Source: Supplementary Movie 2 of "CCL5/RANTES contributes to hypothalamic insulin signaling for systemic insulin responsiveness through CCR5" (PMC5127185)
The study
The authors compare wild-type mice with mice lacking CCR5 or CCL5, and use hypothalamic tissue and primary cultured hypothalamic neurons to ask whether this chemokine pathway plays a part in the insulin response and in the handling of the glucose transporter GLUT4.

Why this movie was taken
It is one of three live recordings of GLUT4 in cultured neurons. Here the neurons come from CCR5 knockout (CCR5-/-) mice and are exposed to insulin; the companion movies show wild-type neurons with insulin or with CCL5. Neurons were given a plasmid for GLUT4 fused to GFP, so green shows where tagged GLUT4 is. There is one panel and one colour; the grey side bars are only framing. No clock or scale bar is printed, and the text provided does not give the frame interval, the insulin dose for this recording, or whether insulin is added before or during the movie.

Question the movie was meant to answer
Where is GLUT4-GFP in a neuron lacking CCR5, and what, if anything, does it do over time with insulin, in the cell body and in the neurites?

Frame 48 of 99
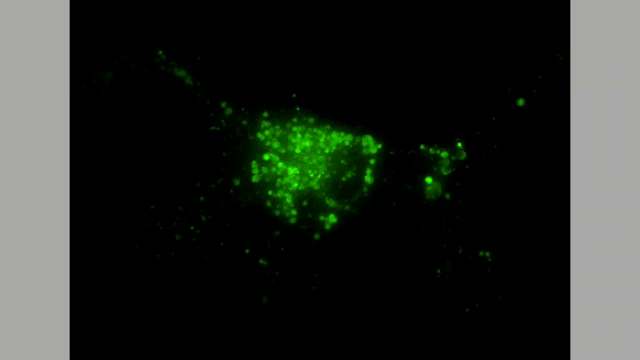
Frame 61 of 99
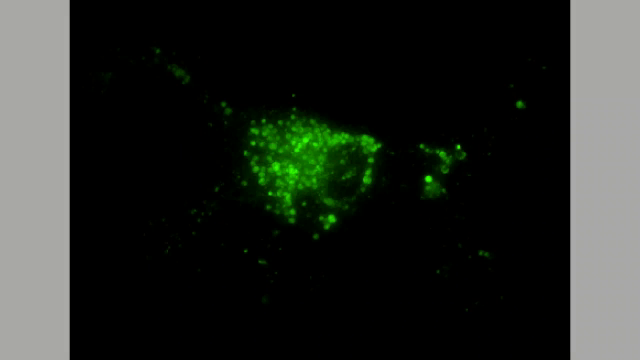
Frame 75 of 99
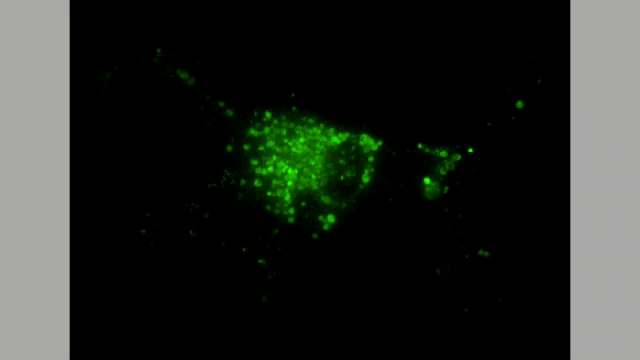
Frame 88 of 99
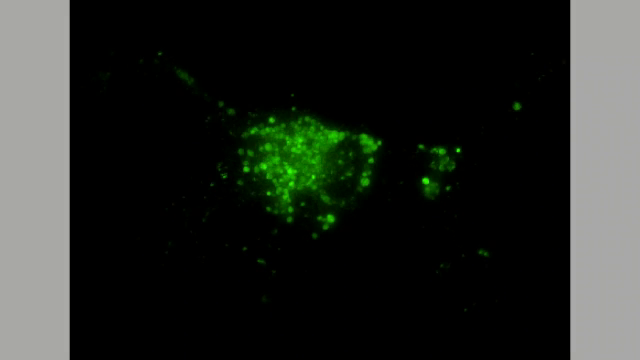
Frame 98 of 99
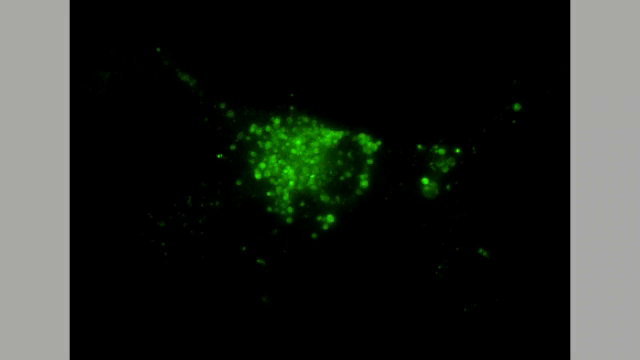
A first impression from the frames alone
The carrier leaves in the same interval that the neighbouring ring-like body loses its ring shape. Seen: through about frame 64 the compact carrier sits beside a ring-like body. At 67 that body looks drawn into a slanted line of signal running from the carrier into the cluster. By 70 the carrier has moved back away from the soma, and by 84 the cluster is a hazier clump with no clear ring. Notes 6 and 7 treated the reversal and the shape change mostly as separate events. Inference: they could be one event, for example a membrane link pulled out between two endosomes, a kiss-and-run contact or tubule fission, with the carrier's release linked to the ring body's deformation. Tilt or chance overlap could look the same at this resolution.

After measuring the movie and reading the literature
Carrier's departure and neighbour's reshaping look unlinked
In one neuron lacking CCR5, a bright GLUT4 spot paused next to a ring-shaped compartment and then moved off; at about the same time the ring ran into other compartments on its opposite side, and the movie gives no good evidence that the two objects were joined or exchanged material.

What cannot be tested comes first: this is one carrier, one ring-like body and one departure in one cell, in a single colour. Membrane contact and content exchange cannot be shown here.

A CCR5-lacking neuron carries GLUT4-GFP in a crowded soma and in a small organelle group in one neurite. A compact, bright carrier travels toward the soma, stops beside a ring-like body, and later moves away. The first reader proposed that its departure and the ring's loss of shape are one event, such as a stretched membrane link.

The raw events are there. The movie holds about 40 distinct images. The carrier sits 8.6-10.5 px from the ring for seven images (frames 49-64) and 18.5 px away by 72. A slanted band appears at 67-74.

The band does not join the two objects. It joins the former ring to the lower cluster on the side away from the carrier: that gap fills from 44 grey levels at 64 to 83 and 100, while the carrier side empties, 36, 21, 12, 0.

The link is not excluded at every moment. With the carrier's blur removed, signal toward the ring exceeds other directions at 64 (31 against -3) and 67 (17 against -4). Ring edge could give this, and so could a faint tether. By 69 the excess is about 6, below what a 10-level bridge adds.

Timing argues against one event. The carrier creeps outward from frame 54, and the ring has drifted toward the soma since about 19. The ring core's change at 64>67 ranks 16th of 29 image steps; 12 of 18 steps with the carrier far away were as large. Ring change and carrier step are unrelated (Spearman -0.08). A wider box, which includes the merger, ranks that step third of 29. Soma-normalised carrier signal is unchanged, 101.8 to 104.6, but it is near clipping. A neighbouring round body also shifts about 2 px between 64 and 72, so shared local movement is possible.

Best explanation: two neighbours moving independently, the ring running into the cluster while a bidirectional carrier turned back. The shared 64-69 interval remains against it.

Neither companion movie has a comparable pair. The paper reports little GLUT4 movement; Fig. 5h marks this carrier before and after it reaches the cluster, without mentioning reversal, ring or contact. The nearest opened work shows kiss-and-run at sorting endosomes with identified compartments and cargo flow; nothing established here adds to it.

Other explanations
(a) Membrane link stretched and cut, or kiss-and-run (about 7%). For: side by side for seven distinct images; residual between them 31 at 64 and 17 at 67; timing. Against: ring edge alone could give that residual at peak distances of 8.2 and 9.8 px; link below about 10 levels at 69; no normalised intensity change (weak test).
(b) Shared local movement of the neurite or a non-membrane tether (about 13%). For: the large round body near the cluster shifts centroid from (428.4, 178.2) at 64 to (427.1, 180.2) at 72, and its image decorrelation rises to 0.093 at 72, so nearby material also rearranges then. Against: image registration gives it at most 0.7 px per axis per step, the bright cluster blob moves under 1 px, and carrier and ring move in opposite directions.
(d) Codec, duplication or clipping artefact (about 5%). For: duplicated, compressed frames and near-clipped carrier. Against: the rearrangement persists across many distinct images.
Local tilt or overlap of the ring is a variant of the main explanation, not excluded without a z-stack. Whole-field defocus is not supported: soma sharpness index is 0.019-0.022 over frames 57-79.

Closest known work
Nearest opened: PMC9359993 (keyword passages): kiss-and-run of Rab5 and Rab11 vesicles with sorting endosomes. Same: a small carrier rests at a larger body and leaves. Differs: identified compartments and demonstrated cargo flow; neither exists here. Nothing established here is left as new beyond it.
PMC9010770 (opened, keyword passages): insulin-triggered heterotypic fusion of static GLUT4 vesicles with travelling endosomes, by dual-colour and single-molecule imaging. Same cargo and stimulus; differs in cell type (earlier work in adipocytes and muscle fibres) and in having fusion evidence.
Seen as abstract only: PMC8186482 (tethering and pore formation of late endocytic organelles, HeLa); PMC6669925 (actin patches and dendritic lysosome positioning); PMC5412567 (ER contacts and endosomal tubule fission).

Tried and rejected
Bridge test with injected bridges of 10-40 levels: rules out a link above about 10 levels at 69 and 72, undecided at 64 and 67. Carrier intensity transfer: none after soma normalisation, but near-clipped. Half-disc carrier flux: about 17% SD, unusable. Ring intensity: unusable, because cluster signal enters the box after 64. Ring change against carrier step: no relation, though the small core misses the merger itself. Drift and defocus: soma shift 0.3 px or less over 64-72 and stable sharpness. Movies 1 and 3: no comparable pair; Movie 3 fades from mean 48 to 9.

